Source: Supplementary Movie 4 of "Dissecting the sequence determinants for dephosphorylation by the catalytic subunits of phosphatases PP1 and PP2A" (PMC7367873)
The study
The authors ask which phosphorylation sites the catalytic subunits of the phosphatases PP1 and PP2A prefer, using peptide libraries and phosphoproteomics. They follow up one candidate PP1 substrate, the docking protein GAB2, which can bind 14-3-3 proteins, by filming it in living human cancer cell lines.

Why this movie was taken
It is the growth factor (EGF) condition in Caco-2 BBe1 cells, a human colon cancer line; companion movies show cells given a PP1-activating peptide or its control peptide. Cells were transiently transfected with GAB2 tagged with the red fluorescent protein mKate2 and serum-starved for 45 min to 1 h before imaging. The single panel is live confocal fluorescence shown in grey: brighter means more mKate2-GAB2. No other structure is labelled. One image was taken every 15 s, and the printed clock runs from 0 to 720 s. EGF (100 ng/mL final) was added after frame 3 (45 s). Scale bar 25 µm.

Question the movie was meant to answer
Does the distribution of mKate2-GAB2 in the cell change after EGF is added and, if so, when and where?

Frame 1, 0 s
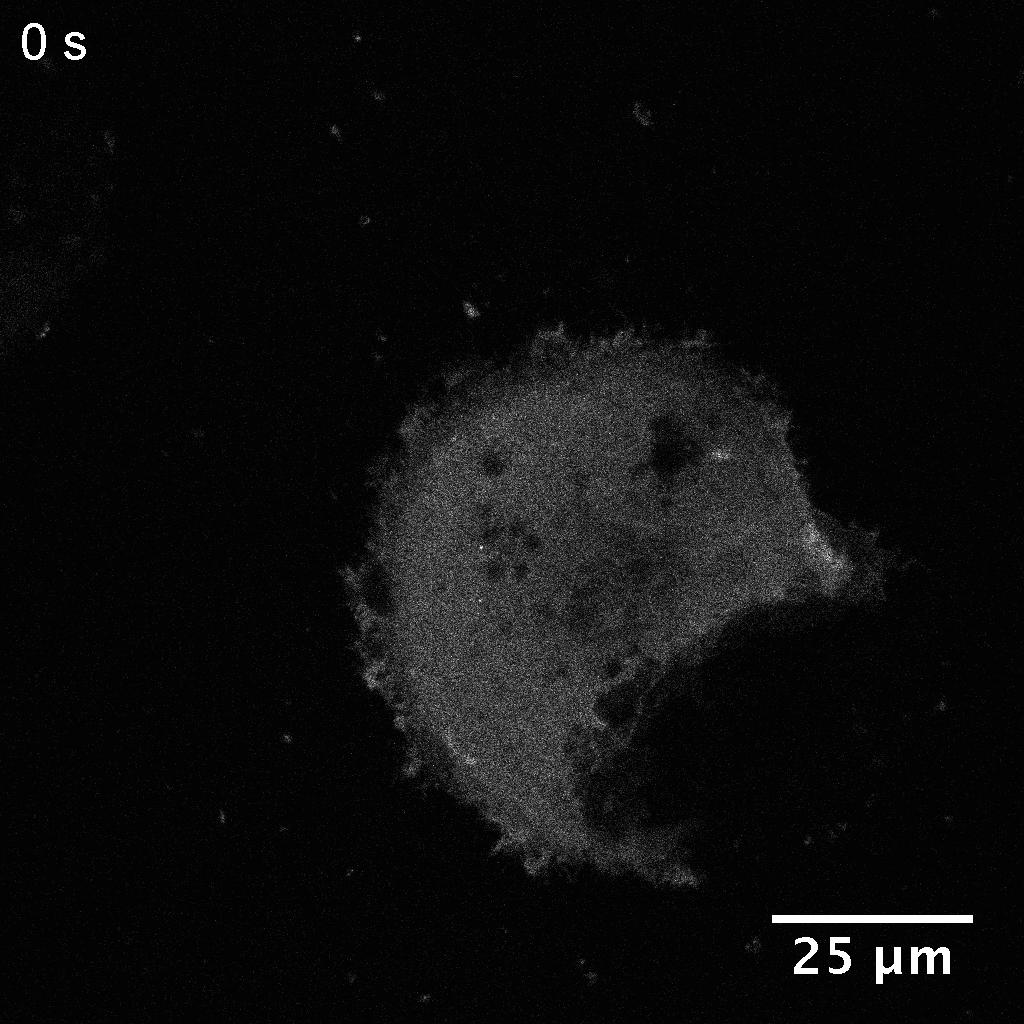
The cell is at rest, with most of its GAB2 in the cytosol and the EGF pathway not yet stimulated. GAB2 is a docking protein without enzyme activity. From other work, active EGF receptor recruits it mainly through the adaptor GRB2, while its PH domain can bind PIP3 in the plasma membrane. Once tyrosine-phosphorylated, GAB2 recruits PI3K and the phosphatase SHP2, and PI3K makes more PIP3, a potential positive loop. Serine/threonine phosphorylation lets 14-3-3 bind GAB2 and weaken its hold on GRB2; a phosphatase such as PP1 could reverse that brake. EGF, due after 45 s, tests whether receptor activation moves GAB2 from cytosol to membrane.

In this starved Caco-2 cell, mKate2-GAB2 fills the cell body almost evenly, and no continuous enriched rim marks the plasma membrane. Rounded gaps are probably vacuoles or other organelles that exclude the protein; the nucleus is not clearly delineated. The thin, ragged margin carries some GAB2, and one protruding corner is brighter. That could be local membrane recruitment, or simply folded or thicker cytoplasm, since no membrane marker separates these. The concave side may border an untransfected neighbour, which would be invisible here. This is the baseline for judging any redistribution.

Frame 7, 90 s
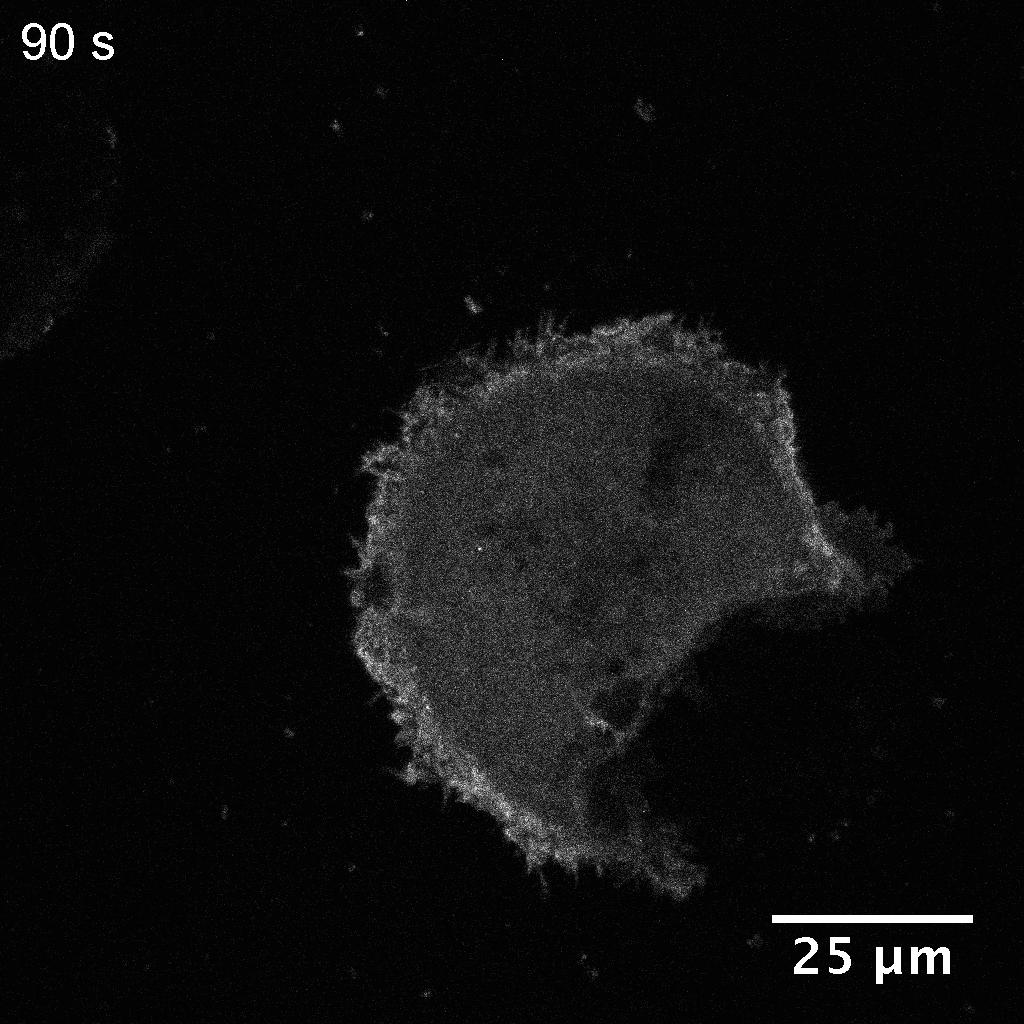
GAB2 is moving from the cytosol to the cell periphery, as expected if EGF has switched on its receptors. The protein stays evenly spread through 60 s; a faint rim appears at 75 s and is strong by 90 s, roughly 30 to 45 s after EGF. The cell interior dims as the rim brightens, so the cell is probably redistributing its existing GAB2; bleaching or new synthesis would not explain both changes so quickly. The thin margin now outshines the thicker body, which cytoplasmic volume alone cannot easily explain.

Active receptors probably capture GAB2 through GRB2, with newly made PIP3 helping to hold it by its PH domain; this movie cannot separate the two. Recruitment is strongest along the free, outward-facing edge and weak along most of the concave side, perhaps because EGF access, receptors or membrane folds differ there. The margin also looks spikier: EGF may be driving actin protrusion, or GAB2 may be revealing existing folds. Some internal gaps fade, possibly through organelle movement or a slight focus shift.

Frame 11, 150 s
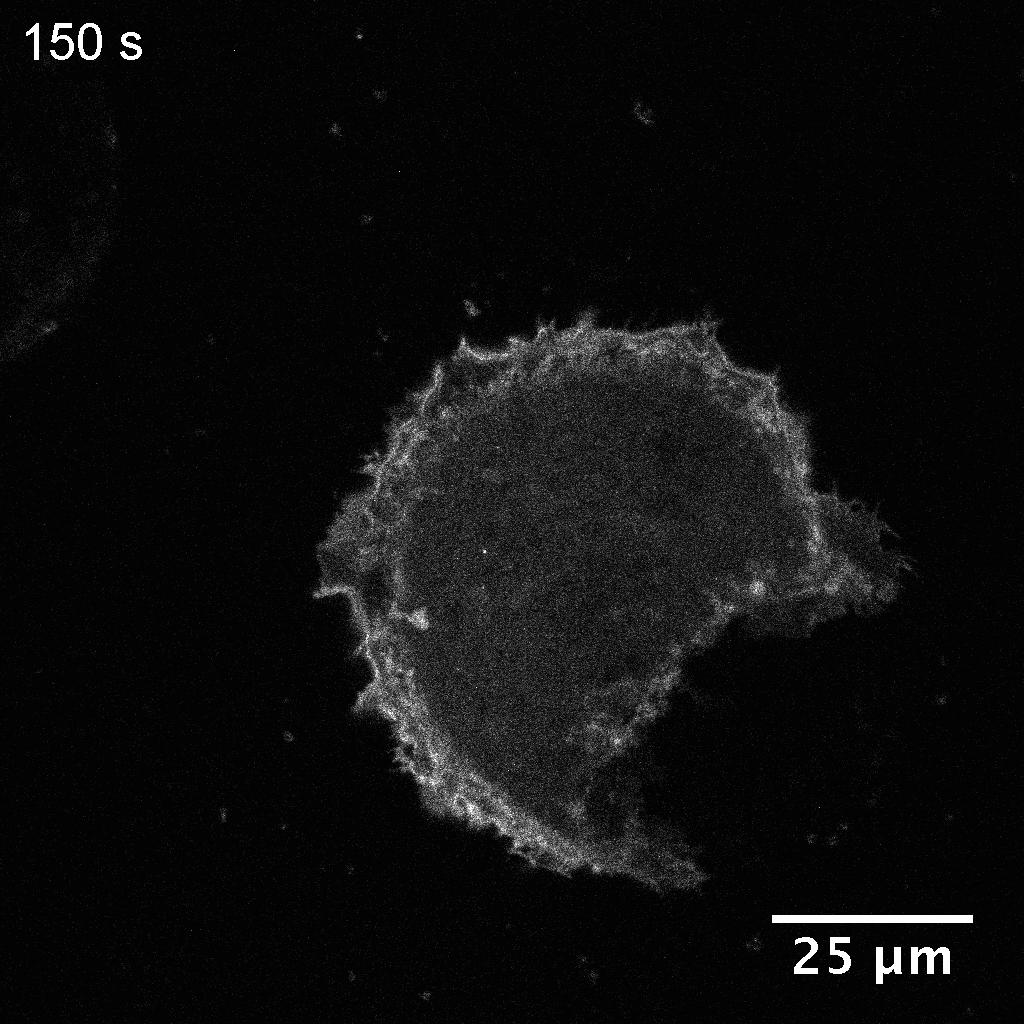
GAB2 is still moving to the cell edge, and the edge itself is now being remodelled. The cell body dims from frame to frame while the peripheral band brightens: by 150 s, about 105 s after EGF, the cytosol has lost about a third of its starting signal and is still falling. This sustained capture fits the proposed GAB2-PI3K-PIP3 loop but does not prove it.

The concave side, weak at 90 s, gains a clear rim by 135 to 150 s. Its membrane can therefore recruit GAB2, only 45 to 60 s later, perhaps because EGF or PIP3 arrives or builds up there more slowly. From about 105 to 135 s GAB2 also outlines a rounded hollow, 5 to 6 µm wide, beside this edge; the same hollow was a GAB2-free gap at 0 s. Its lining may be a pocket of surface membrane, or membrane folded over a vacuole.

The outer margin pushes out a few micrometres in places, and veils fill in between spikes, so EGF is probably driving actin-based ruffling, rather than GAB2 only revealing old folds. A GAB2-rich patch just inside the margin appears at 105 s and brightens in place; it may be a ruffle, a forming macropinosome or an endosome, but without a membrane or endosome marker these cannot be told apart.

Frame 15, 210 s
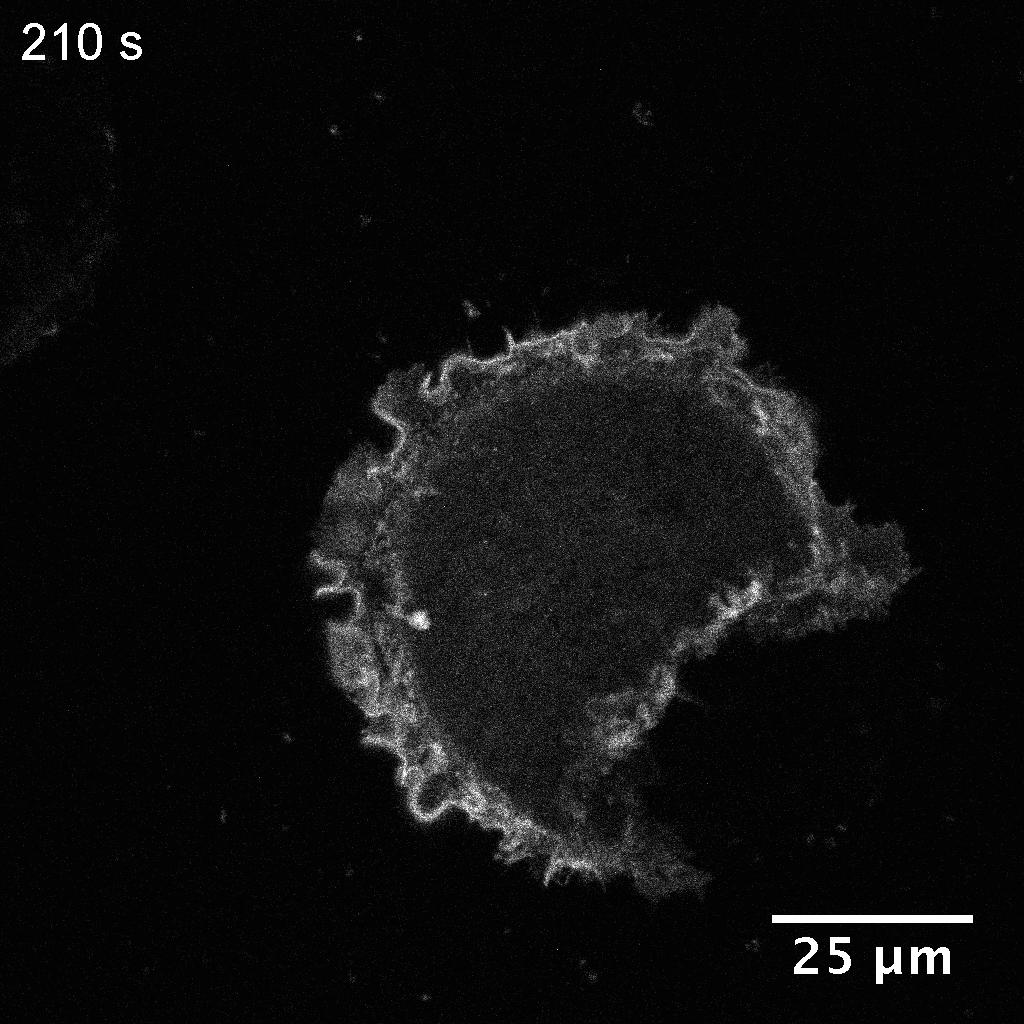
The cell is now turning GAB2-rich membrane into broad ruffles, while recruitment itself is slowing but not finished. The cytosol falls further between 150 and 210 s, from about two thirds to about half of its resting signal, at less than half the rate seen at onset. The readily captured pool is probably running down, or free binding sites are filling.

Along the outer margin, short spikes give way to rounded lobes and flat veils that spread over a few tens of seconds. This fits branched actin driven by Rac, which fibroblasts need to make such veils (PMC3817791), though Rac is not labelled here. PIP3 may accompany ruffles rather than drive them: in macrophages, PI3K inhibition barely changed ruffling (PMC8355319). GAB2 is moderate across the veils and brightest along curling edges, where membrane is probably folded or seen edge-on; brightness there need not mean denser recruitment. One edge curls around a dark hollow, like a macropinocytic cup, but no closure is visible.

The concave side keeps gaining GAB2, with a spot near the protruding corner extending into a ragged band. The inner patch brightens without moving inward and is joined to the margin by a short stalk, favouring a membrane fold or invagination over a travelling endosome.

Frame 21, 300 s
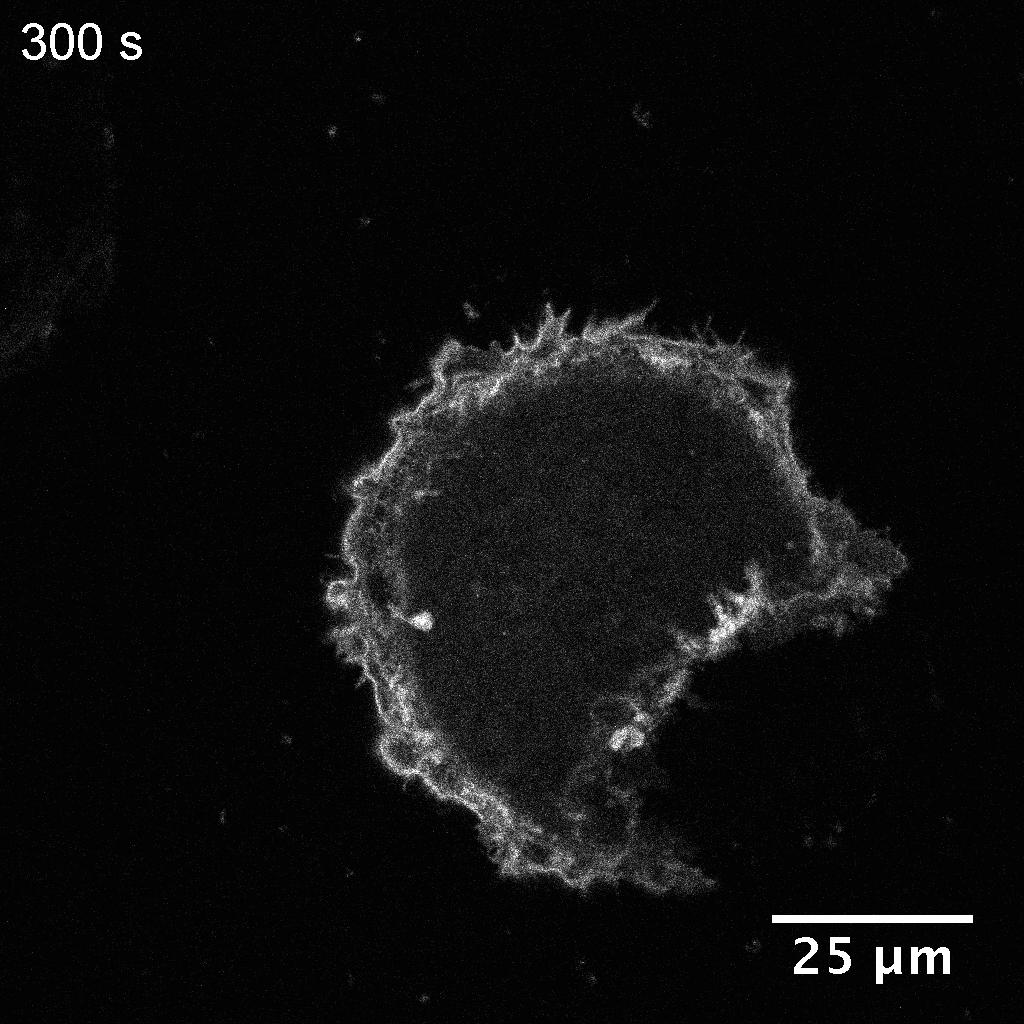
The cell is now pulling in its EGF-induced veils while keeping GAB2 at the membrane, so recruitment outlasts this round of protrusion. The broad lobes persist to about 240 s, then curl and withdraw by 255 to 270 s, leaving a margin several micrometres further in with short spikes, probably filopodia or retraction fibres. Branched-actin drive may be falling locally, or the ruffles may simply be folding back. The margin sharpens as it narrows, so compacted membrane could explain much of its brightness. The cell interior stays dim, with no sign of GAB2 returning to the cytosol and so no visible 14-3-3-type release yet.

The hollow beside the outer margin becomes a small, closed-looking ring that shrinks but stays at the edge: perhaps a closing macropinocytic cup, though one optical plane cannot show sealing.

On the concave side, GAB2 still accumulates, in finger-like folds pointing into the cell body and in a compact spot further along. The stalked inner patch remains anchored, supporting a membrane fold or invagination.

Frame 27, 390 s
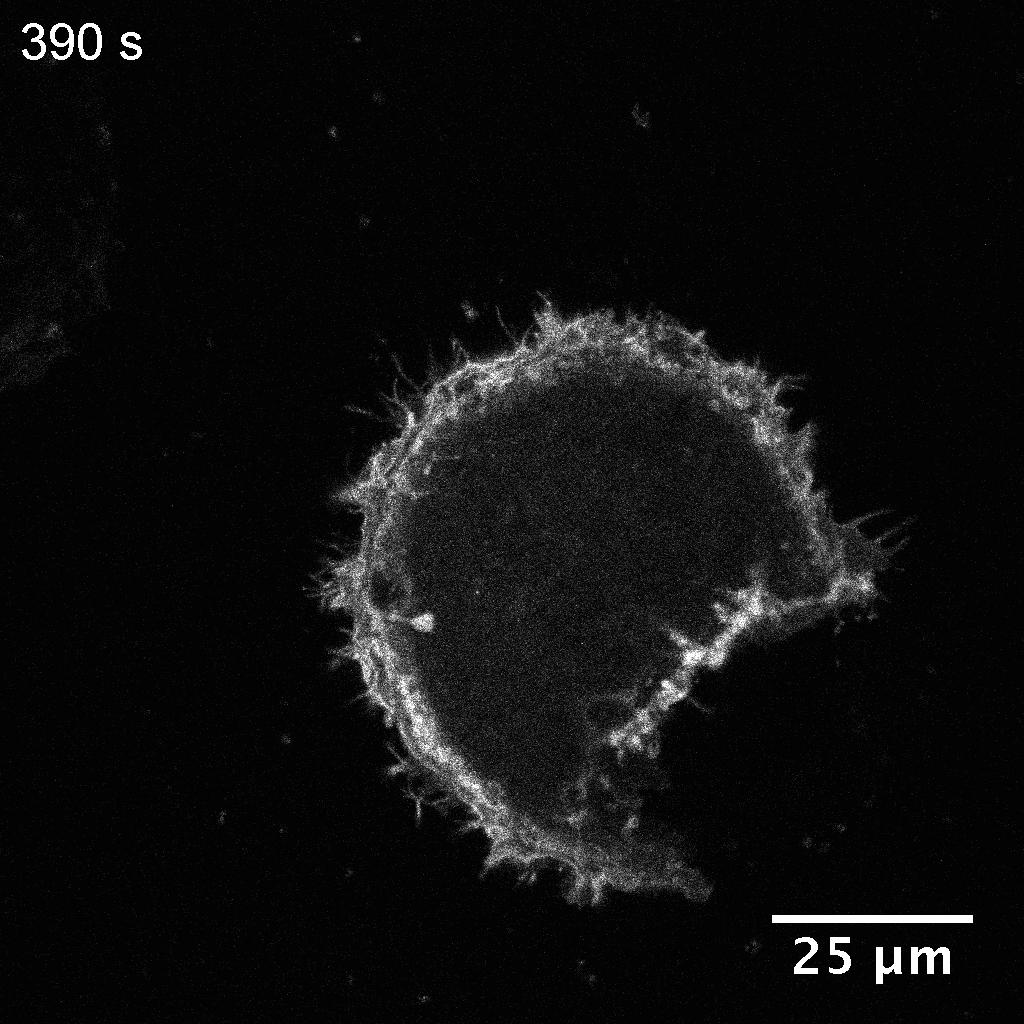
The cell trades broad ruffles for a tighter, spiky margin and then begins to probe outward again, while GAB2 stays on the membrane more than five minutes after EGF. Its interior reaches a low plateau from about 345 s, a little over 40% of the resting signal, so capture and release are probably close to balance and there is no visible return of GAB2 to the cytosol.

The outer margin draws in by another 1 to 2 µm in places, and the cell's footprint is smallest at about 345 s. One lobe billows again at 315 to 330 s, then flattens. The small rings at the edge collapse into the margin by about 345 s with no vesicle seen moving inward, which weakens the macropinosome reading.

From 345 to 390 s thin spikes multiply and lengthen, some to about 7 µm, and the footprint starts to grow again. At the protruding corner they end near the veil's former edge, suggesting retraction fibres; elsewhere some reach beyond the 300 s margin, more like growing filopodia.

Along the concave side, separate GAB2 patches join into a nearly continuous, knobbly band by about 360 s, through late recruitment, membrane folding or both. The stalked patch stays anchored.

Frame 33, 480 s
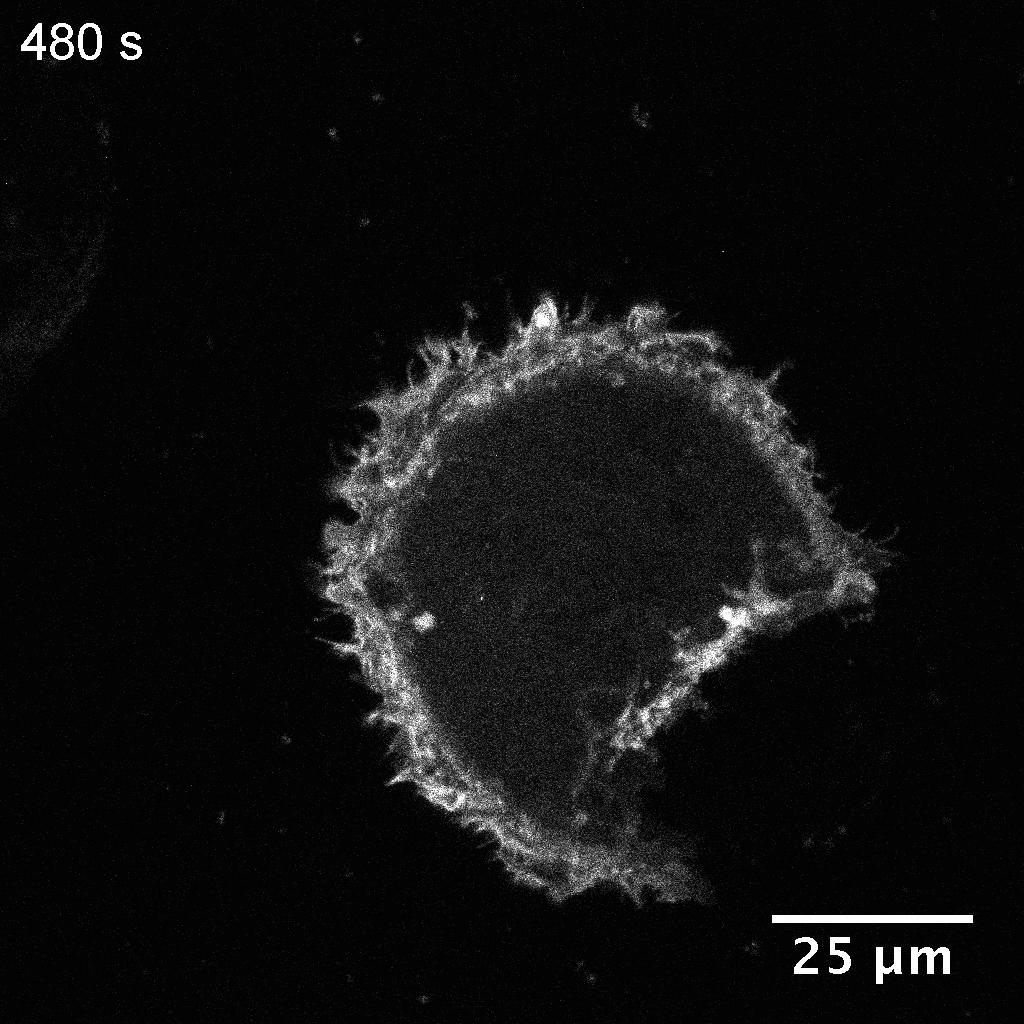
The cell has restarted veil-like protrusion while GAB2 stays at the membrane. From about 405 s, flat veils fill in between spikes on the outer margin opposite the concave side, where the edge advances by about 3 µm on average, and further at some tips, by 435 to 450 s. By 480 s they have broken into ragged folds and short spikes. Local bursts of Rac-driven actin assembly, each soon ending, could produce this patchy cycling, though Rac is not labelled.

A GAB2-lined ring, 3 to 4 µm wide, stands at the base of one veil at 435 to 450 s and loses its outline by 480 s. It resembles a ruffle folding into a cup, but nothing is seen moving inward from it. GAB2 also brightens at a small outer-edge protrusion from 450 s and in a rounded spot on the concave band by 480 s. Folded membrane or local clustering could explain either; uptake is not demonstrated. The older inner patch stays in place, but its stalk fades, so detachment or a change of focal plane now weakens the anchored-fold reading.

The interior remains dim more than seven minutes after EGF, with no visible release of GAB2 to the cytosol.

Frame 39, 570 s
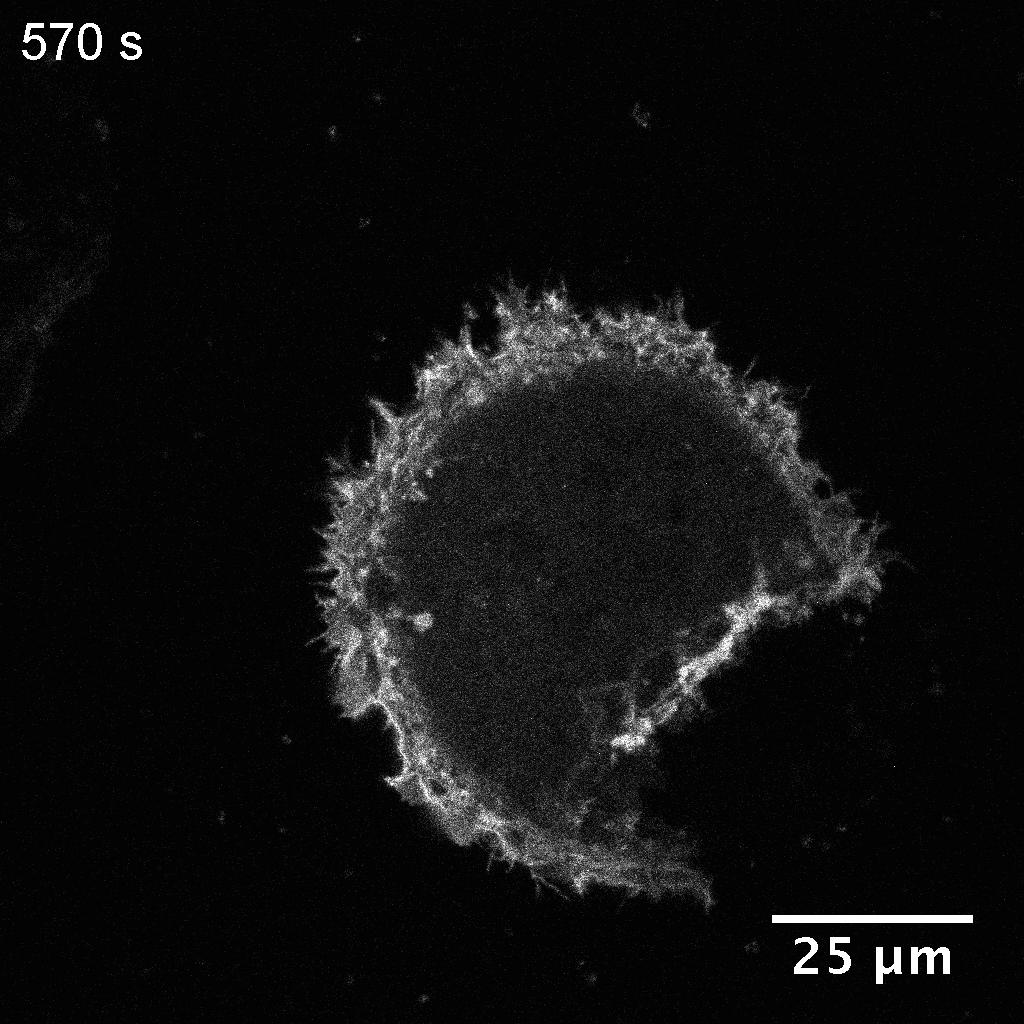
The cell holds GAB2 at its membrane nearly nine minutes after EGF while continuing to reshape that membrane. The interior stays about as dim as at 480 s, so recruitment and any release are probably near balance, although a static image cannot show exchange of individual molecules.

Individual veils remain local and short-lived, yet the cell's footprint grows by about 3% over these 90 s, so protrusion now outweighs retraction. By 555 to 570 s, small veils fill in between spikes on the outer margin near the stalked patch and near the protruding corner, while other stretches stay spiky. This fits patchy actin assembly continuing under sustained signalling.

The bright spot on the concave band elongates at 495 s and is lost into the band by about 540 s, leaving a narrower, straighter line. The outer-edge spot also disperses. Both therefore look more like transient membrane folds than GAB2-loaded vesicles moving inward. The faint GAB2-lined loop by the band's end furthest from the corner encloses the same hollow that excluded GAB2 before EGF, so a persistent pocket or vacuole is more likely than a new fold.

The inner patch's stalk is visible again, so its earlier fading was probably a focal change, and the anchored-fold reading regains support.

